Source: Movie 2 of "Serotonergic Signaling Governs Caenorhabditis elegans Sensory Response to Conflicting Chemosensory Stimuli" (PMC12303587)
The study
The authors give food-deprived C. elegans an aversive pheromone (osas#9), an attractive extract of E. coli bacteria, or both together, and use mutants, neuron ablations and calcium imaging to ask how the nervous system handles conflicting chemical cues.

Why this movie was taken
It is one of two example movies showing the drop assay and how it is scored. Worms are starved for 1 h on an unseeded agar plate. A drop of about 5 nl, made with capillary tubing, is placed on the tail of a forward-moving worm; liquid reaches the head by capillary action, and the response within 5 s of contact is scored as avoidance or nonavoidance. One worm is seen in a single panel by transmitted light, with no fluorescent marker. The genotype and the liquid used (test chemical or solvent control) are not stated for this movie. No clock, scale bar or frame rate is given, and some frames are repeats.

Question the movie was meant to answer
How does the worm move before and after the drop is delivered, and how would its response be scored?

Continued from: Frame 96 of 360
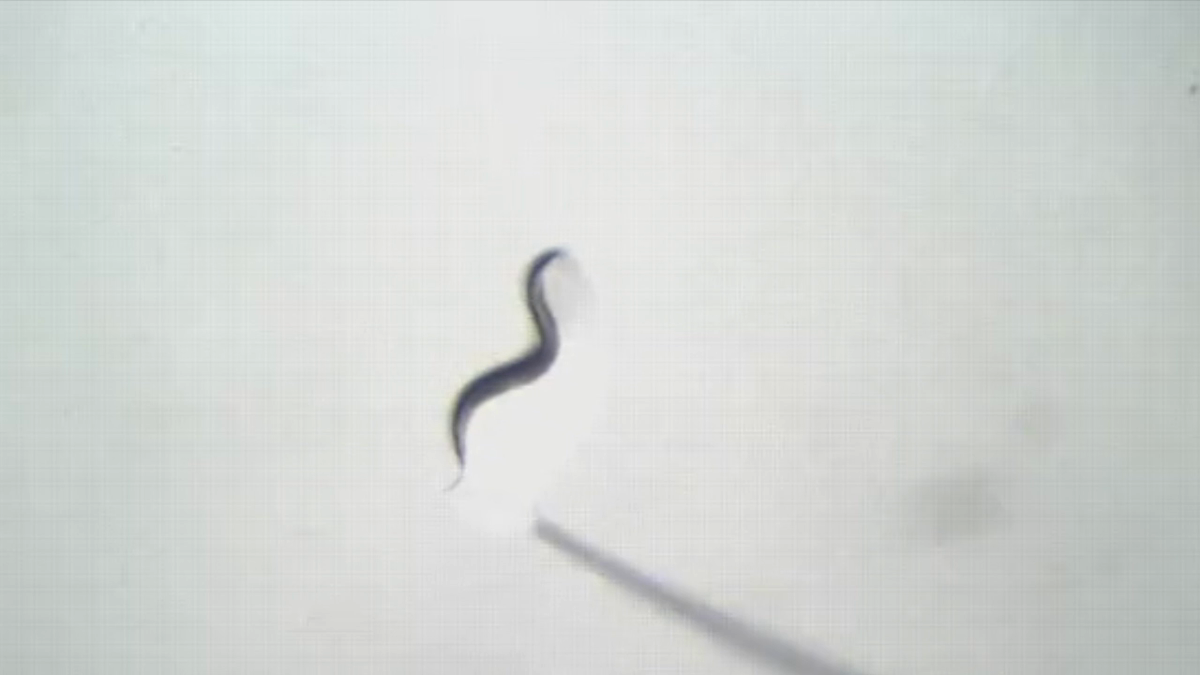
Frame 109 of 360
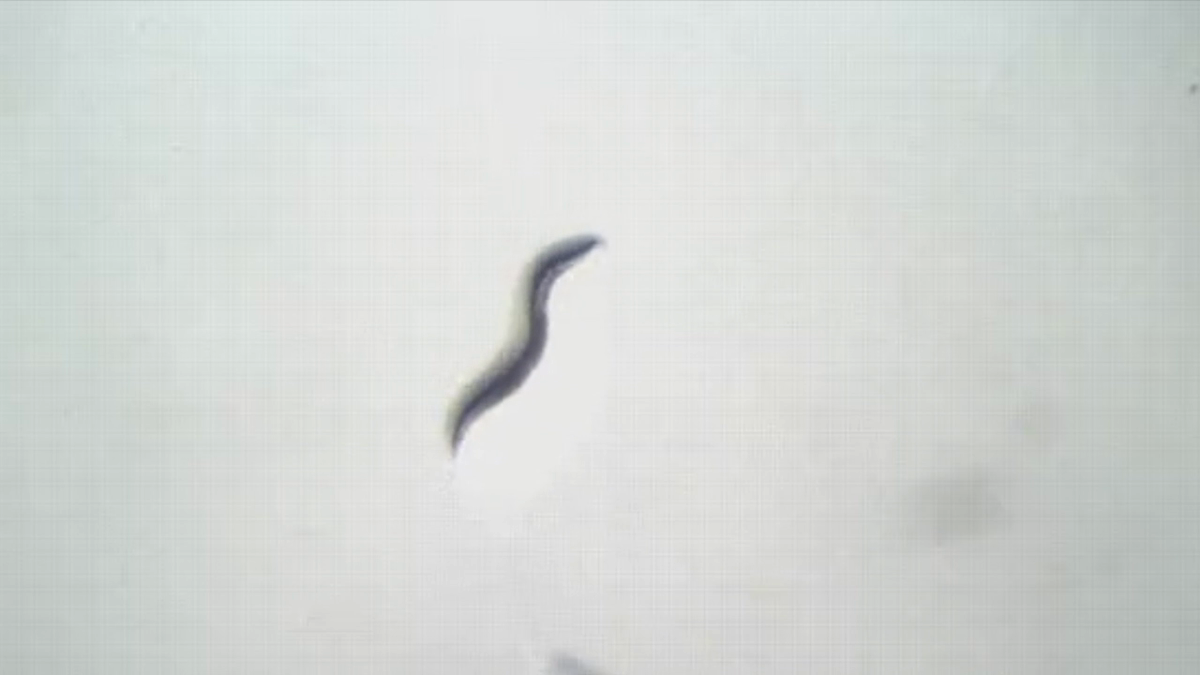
The worm carries on forward after probable wetting of its nose, with no sign so far of the AVA-driven backward wave that reversal needs. Its nose advances steadily by about 14% of a body length and the hooked head opens into a longer, straighter reach, probably as B-type motor neurons sustain forward drive while head muscle on the curled side relaxes.

The worm also straightens and its grip changes. The bends still pass from head to tail along the body, but they become shallower and no longer stay in place on the agar: the bulge behind the neck draws back from the pool while the trunk behind it moves toward the pool. Opposite movements like these are what unbending and tailward slip would give; a simple pull on the whole trunk by surface tension would shift it one way. Part of the nose's advance therefore comes from unbending, and liquid probably loosens the hold on the agar. The posterior body gains little ground; the fine tail tip is too faint to track.

The haze in the head curve clears early on, as expected if the liquid levels into a smoother film. The behaviour leans toward nonavoidance, but without a frame rate I cannot tell how much of the 5 s has passed.

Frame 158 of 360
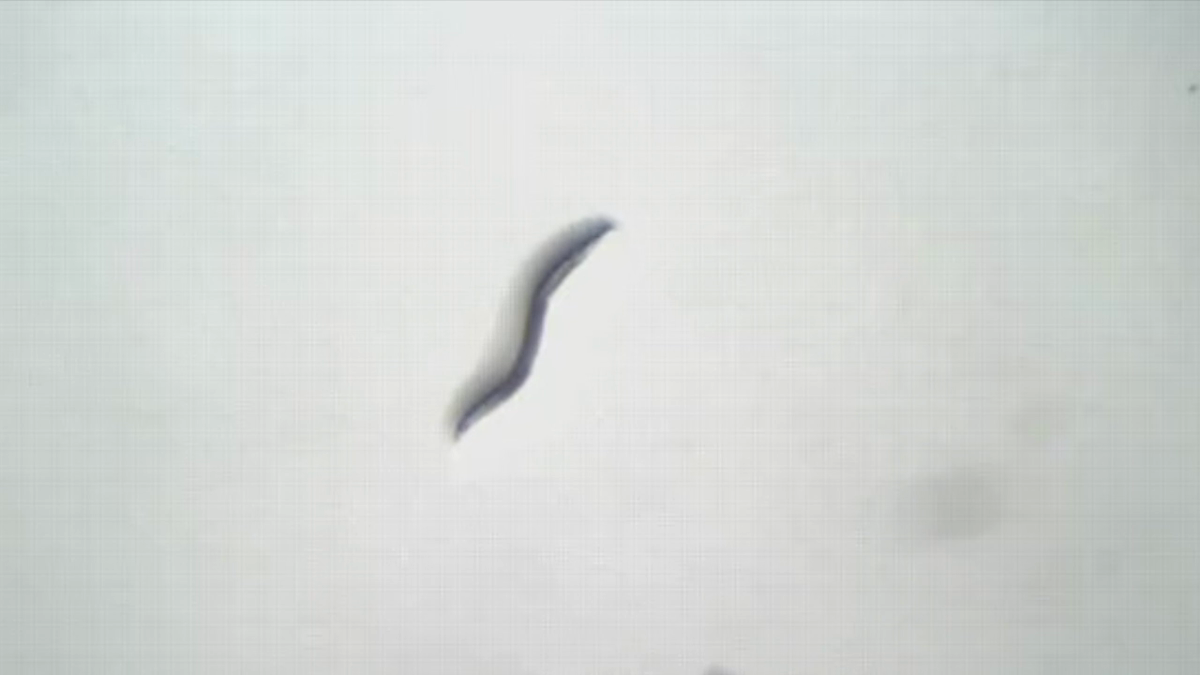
The worm finishes its forward reach and then nearly pauses, still without reversing. Early on, the nose gains a little more ground and the head straightens further, while the visible rear end is drawn slightly forward. The mid-body bend bulging toward the pool shifts back toward the tail and stays shallow, which fits a weak forward wave passing through B-type motor neurons. After that, the nose barely moves and only the rear bend changes slightly. Repeated frames may exaggerate the stillness.

The pause could mean forward drive has dropped without AVA taking over, but the worm also nearly paused before the drop, so it need not be a response to the cue. The pool's edge fades, probably as liquid soaks into the agar or levels out. A grey band widens along the opposite flank, probably a meniscus that could press on the body and add drag.

The behaviour still leans toward nonavoidance, although how much of the 5 s window has passed is unknown.

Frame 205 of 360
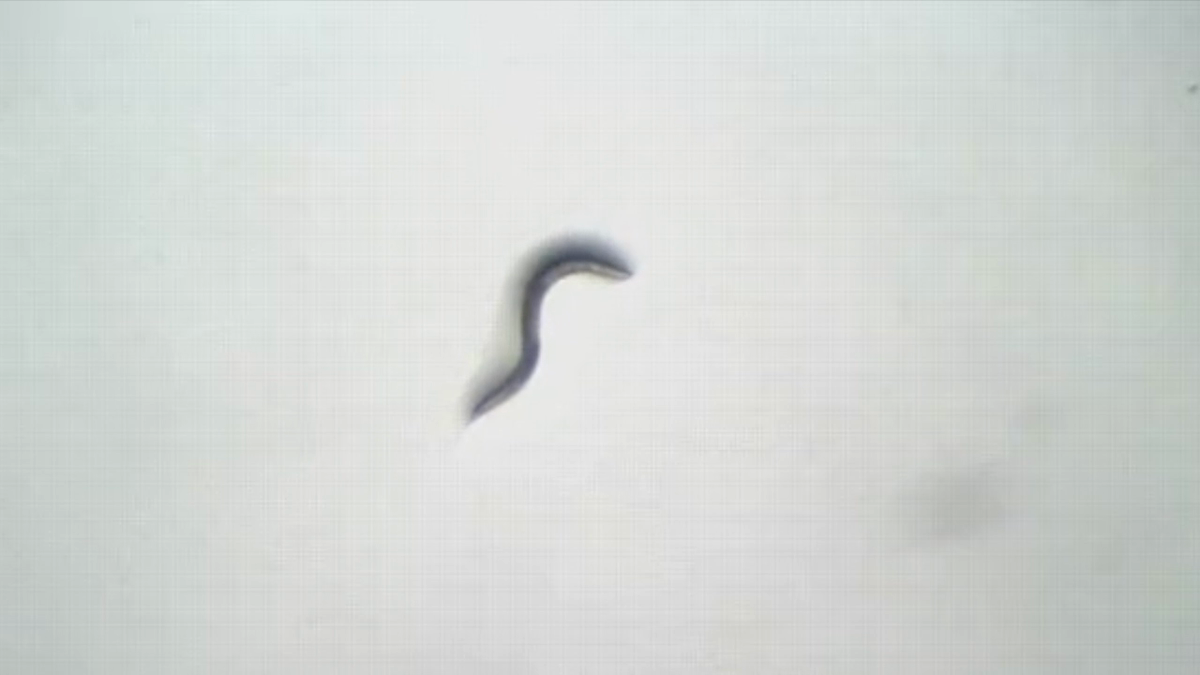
The worm resumes activity from the front: its head bends deeply toward the pool side while the body follows slightly forward, still without reversing. It stays nearly still at first, then the tip tilts and the head curls into a pronounced arch. The visible rear end starts to move forward only after this bend is under way, by just under a tenth of a body length. Head motor neurons have probably begun a new half-cycle, with weak B-type drive behind it. An AVA-driven reversal should instead push the rear end backward.

Not all of this is propulsion. The nose moves mostly sideways, and deepening the bend also draws the two ends together. The rear bend drifts forward on the agar by roughly half as much as the rear end does, so the body partly slides through it and partly carries it along, which fits incomplete grip in the liquid film.

The frame 158 pause was therefore temporary. The bend could be steering or exploration, but it is not the tight fold of an omega turn. The behaviour still leans toward nonavoidance, with elapsed time unknown.

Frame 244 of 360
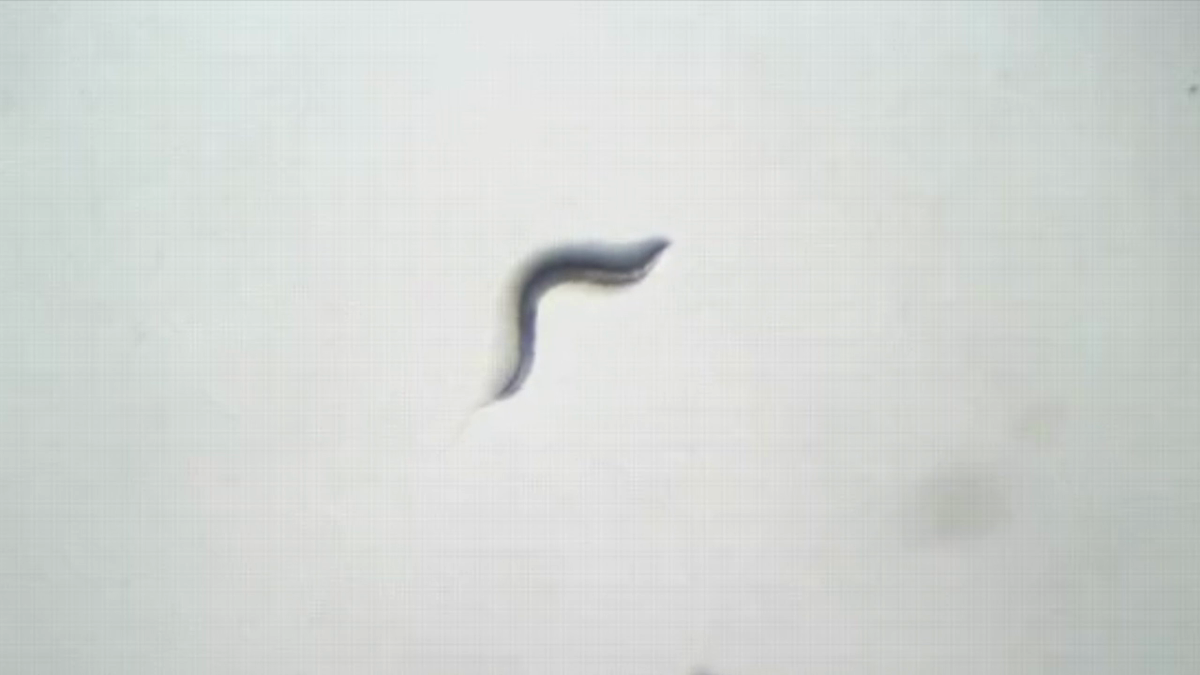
The worm has resumed coordinated forward crawling, which strengthens the case for nonavoidance. Its nose pushes out of the arch, then progressively tilts to the opposite side, leaving a new counter-bend near the head. Head motor neurons have probably switched contraction between dorsal and ventral muscle. The frame 205 arch was therefore one half-cycle of undulation, rather than the start of an escape turn.

The arch stays nearly in place on the agar while the body slides through it, and all the bends come to lie about 14% of a body length nearer the tail. This head-to-tail wave is expected of B-type motor neuron drive and shows better grip than in frame 205. The nose advances by about 17% of a body length and the visible rear end by about 13%, so this is real progress, not just unbending.

The grey band along the flank thins, perhaps as liquid drains and drag falls. A pale thread lengthens behind the worm while its far end hardly moves, so its outer part is probably not tail; it may be a liquid trail or a leftover of the tail's earlier position in the compressed video. The elapsed time remains unknown.

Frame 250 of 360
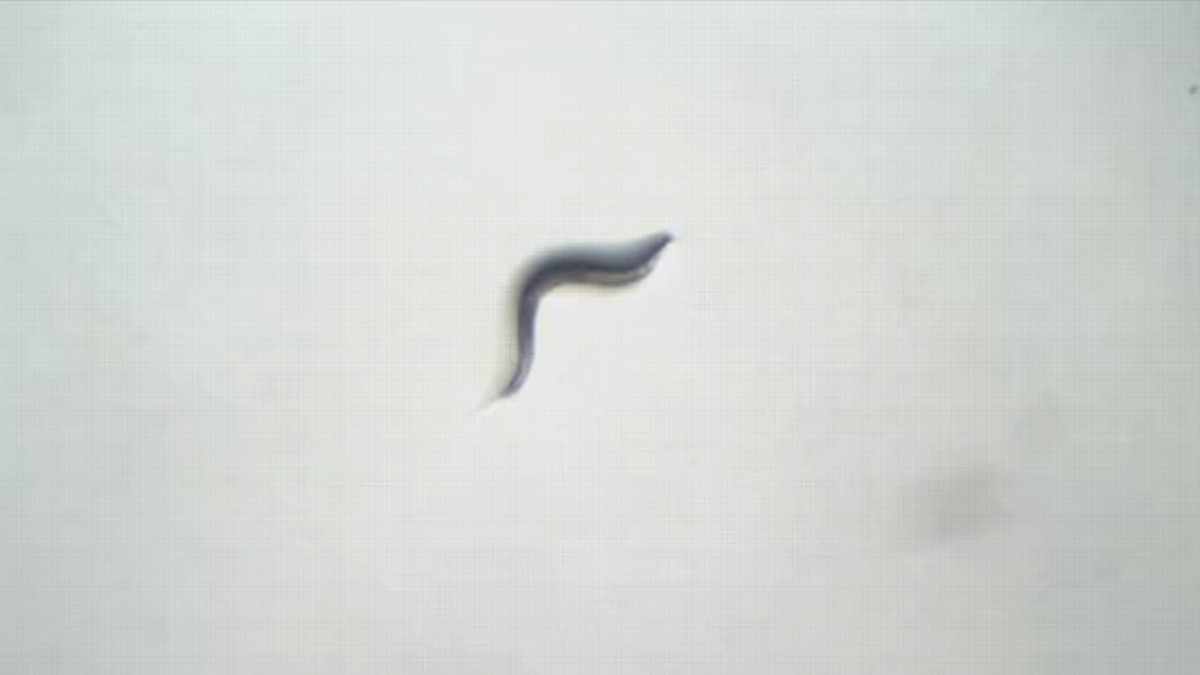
The worm continues slowly forward and adds slightly to its new head counter-bend, with no reversal. The nose gains a little ground and tilts further to the side it had already turned toward, while the visible rear end slides a short way up the body's track and the main bend holds its place on the agar. Head muscle on the inner side of the counter-bend is probably still shortening, while B-type motor neurons keep a weak forward wave going behind it.

The outer part of the pale thread behind the body disappears in a single frame, when the whole image is refreshed at once, so it was very probably a leftover of earlier tail positions in the compressed video; neither tail nor draining liquid need be invoked. The tail did not shorten. The short taper that survives the refresh is probably the real tail.

The behaviour still leans toward nonavoidance.

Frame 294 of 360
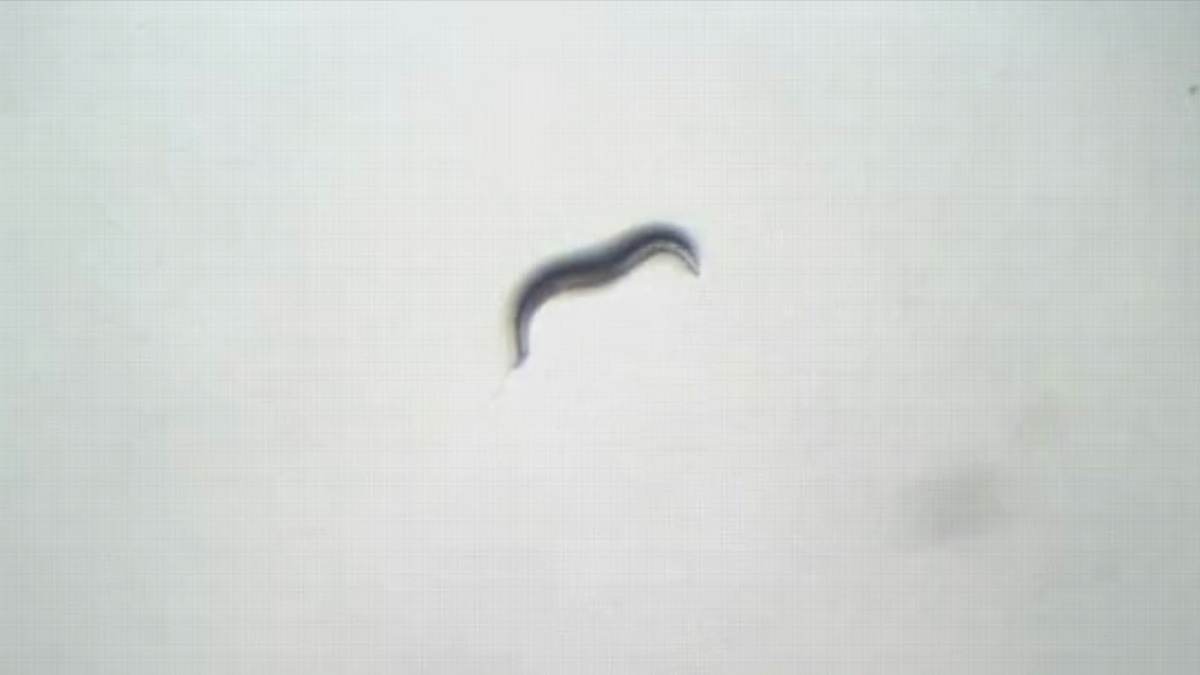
The worm completes another half-cycle of forward undulation, with no reversal. Its nose first extends along the tilt it held at frame 250, then swings across and curls to the opposite side, forming a new head arch toward the side of the former pool. Head motor neurons have probably switched dorsal–ventral contraction again.

The earlier counter-bend now lies in the mid-body, nearly a fifth of a body length further back than it was. The older bend drifts only about 5% of a body length tailward on the agar while the body slides through it, and the hook near the tail straightens. This head-to-tail order is what B-type motor neuron drive would give, with fairly good grip and some slip. The visible rear end advances by about 13% of a body length, faster while the nose extends and slower as the head curls. The pale taper follows at first, then stops while the rear goes on a little, so its outer end is no longer a safe marker of the tail tip.

Since the similar arch at frame 205, the head has completed roughly one full bending cycle. Recovered rhythm without backward movement favours nonavoidance, although frames cannot be converted to seconds.

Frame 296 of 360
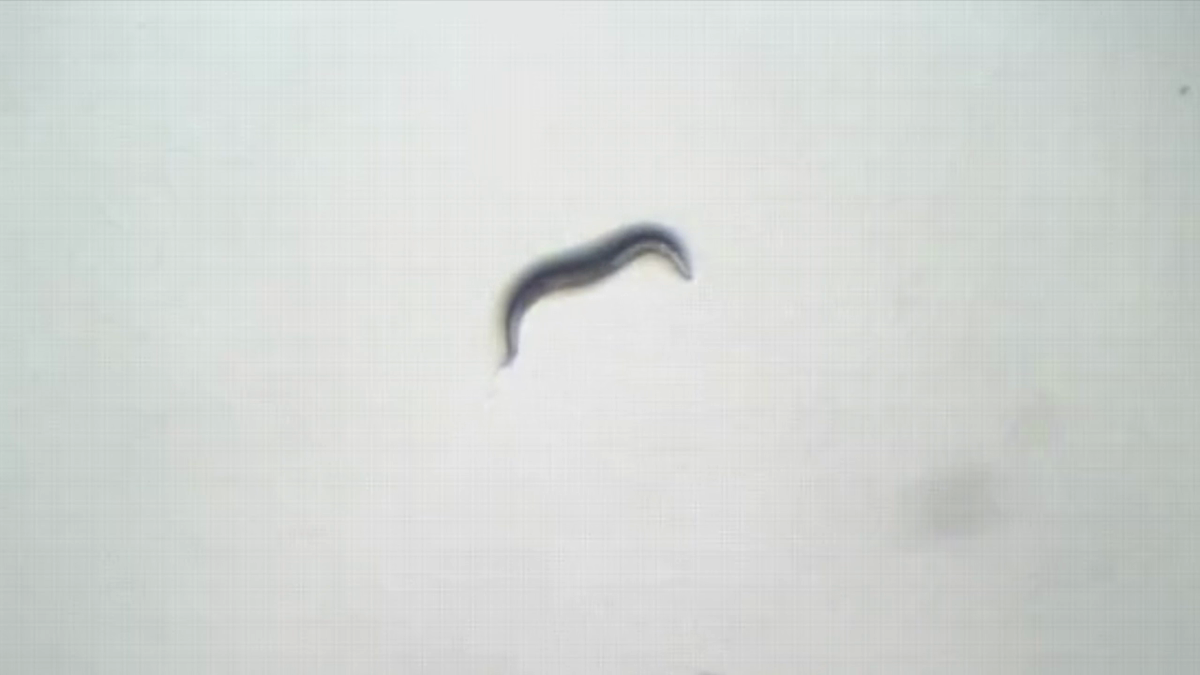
The worm made almost no crawling stroke of its own over this very short interval, and its apparent slip backward is not a reversal. Nose, mid-body and rear all shift in nearly the same direction by similar amounts, and a speck on the agar shifts with them, so the plate was probably moved, as in frame 3. In an AVA-driven reversal the rear would lead back along the body's axis while bends travelled toward the head. Here the rear moves mostly sideways and the bends keep their places along the body.

Relative to the speck, only the nose shows a slight change of its own, reaching a little further down the inner side of its arch. Head muscle on that side is probably still shortening as the half-cycle from frame 294 continues, though the change is close to the limit of what can be resolved. The evidence still favours nonavoidance.

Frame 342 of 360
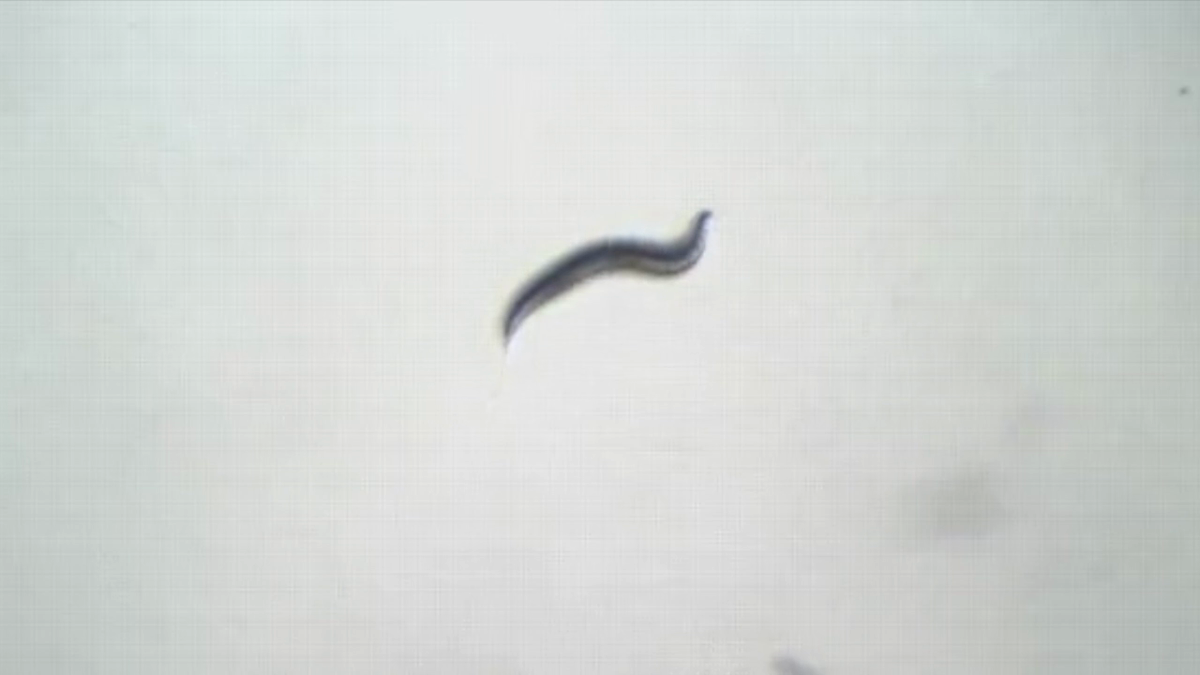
The worm starts another forward half-cycle, again without reversing. Its nose first reaches out of the arch, then sweeps across to the opposite side, where a deep counter-bend forms behind it. Contraction has probably switched between dorsal and ventral head muscle, with motor neurons such as SMD likely involved. Most of the forward gain comes during the reach; later the nose moves almost entirely sideways.

The former head arch now lies nearer the mid-body, and the hook near the tail opens out, so bending still passes from head to tail as expected of B-type motor neurons. However, the arch also slips tailward on the agar and flattens, and the shallow counter-bend behind it fades. The visible rear advances by just under a tenth of a body length. Grip is therefore poorer than in frames 244–294, where the bends drifted less.

A dark object enters the field far from the worm, so it has not touched the animal. Nonavoidance remains the likely score.

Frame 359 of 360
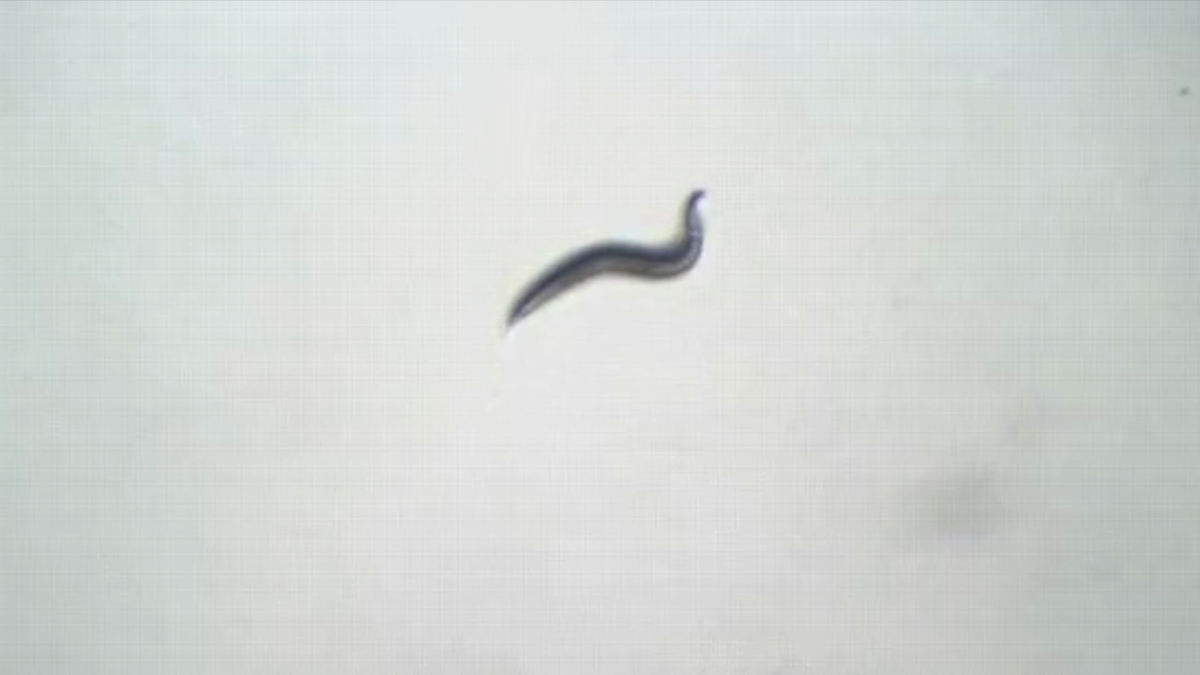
The worm ends the movie still crawling slowly forward, with no AVA-type reversal and no omega turn. Its neck counter-bend deepens while holding its place on the agar, so head muscle on the inner side is probably still shortening. The nose advances by a little under a tenth of a body length, first swinging further in the direction of the frame 342 sweep. Late on, its very tip hooks back the other way. That hook could be exploration or the start of the next half-cycle.

The visible rear slides forward by a similar or slightly smaller amount and straightens, while the mid-body arch drifts a little tailward. This fits continued B-type motor neuron drive with some slip. An agar speck stays put, so the plate did not move.

Across the movie, the worm pauses after probable nose wetting but never visibly backs up, so nonavoidance is the likely score. Without a frame rate, the 5 s limit cannot be placed. Nor can the result separate a solvent control from an attractive, tolerated or undetected cue.

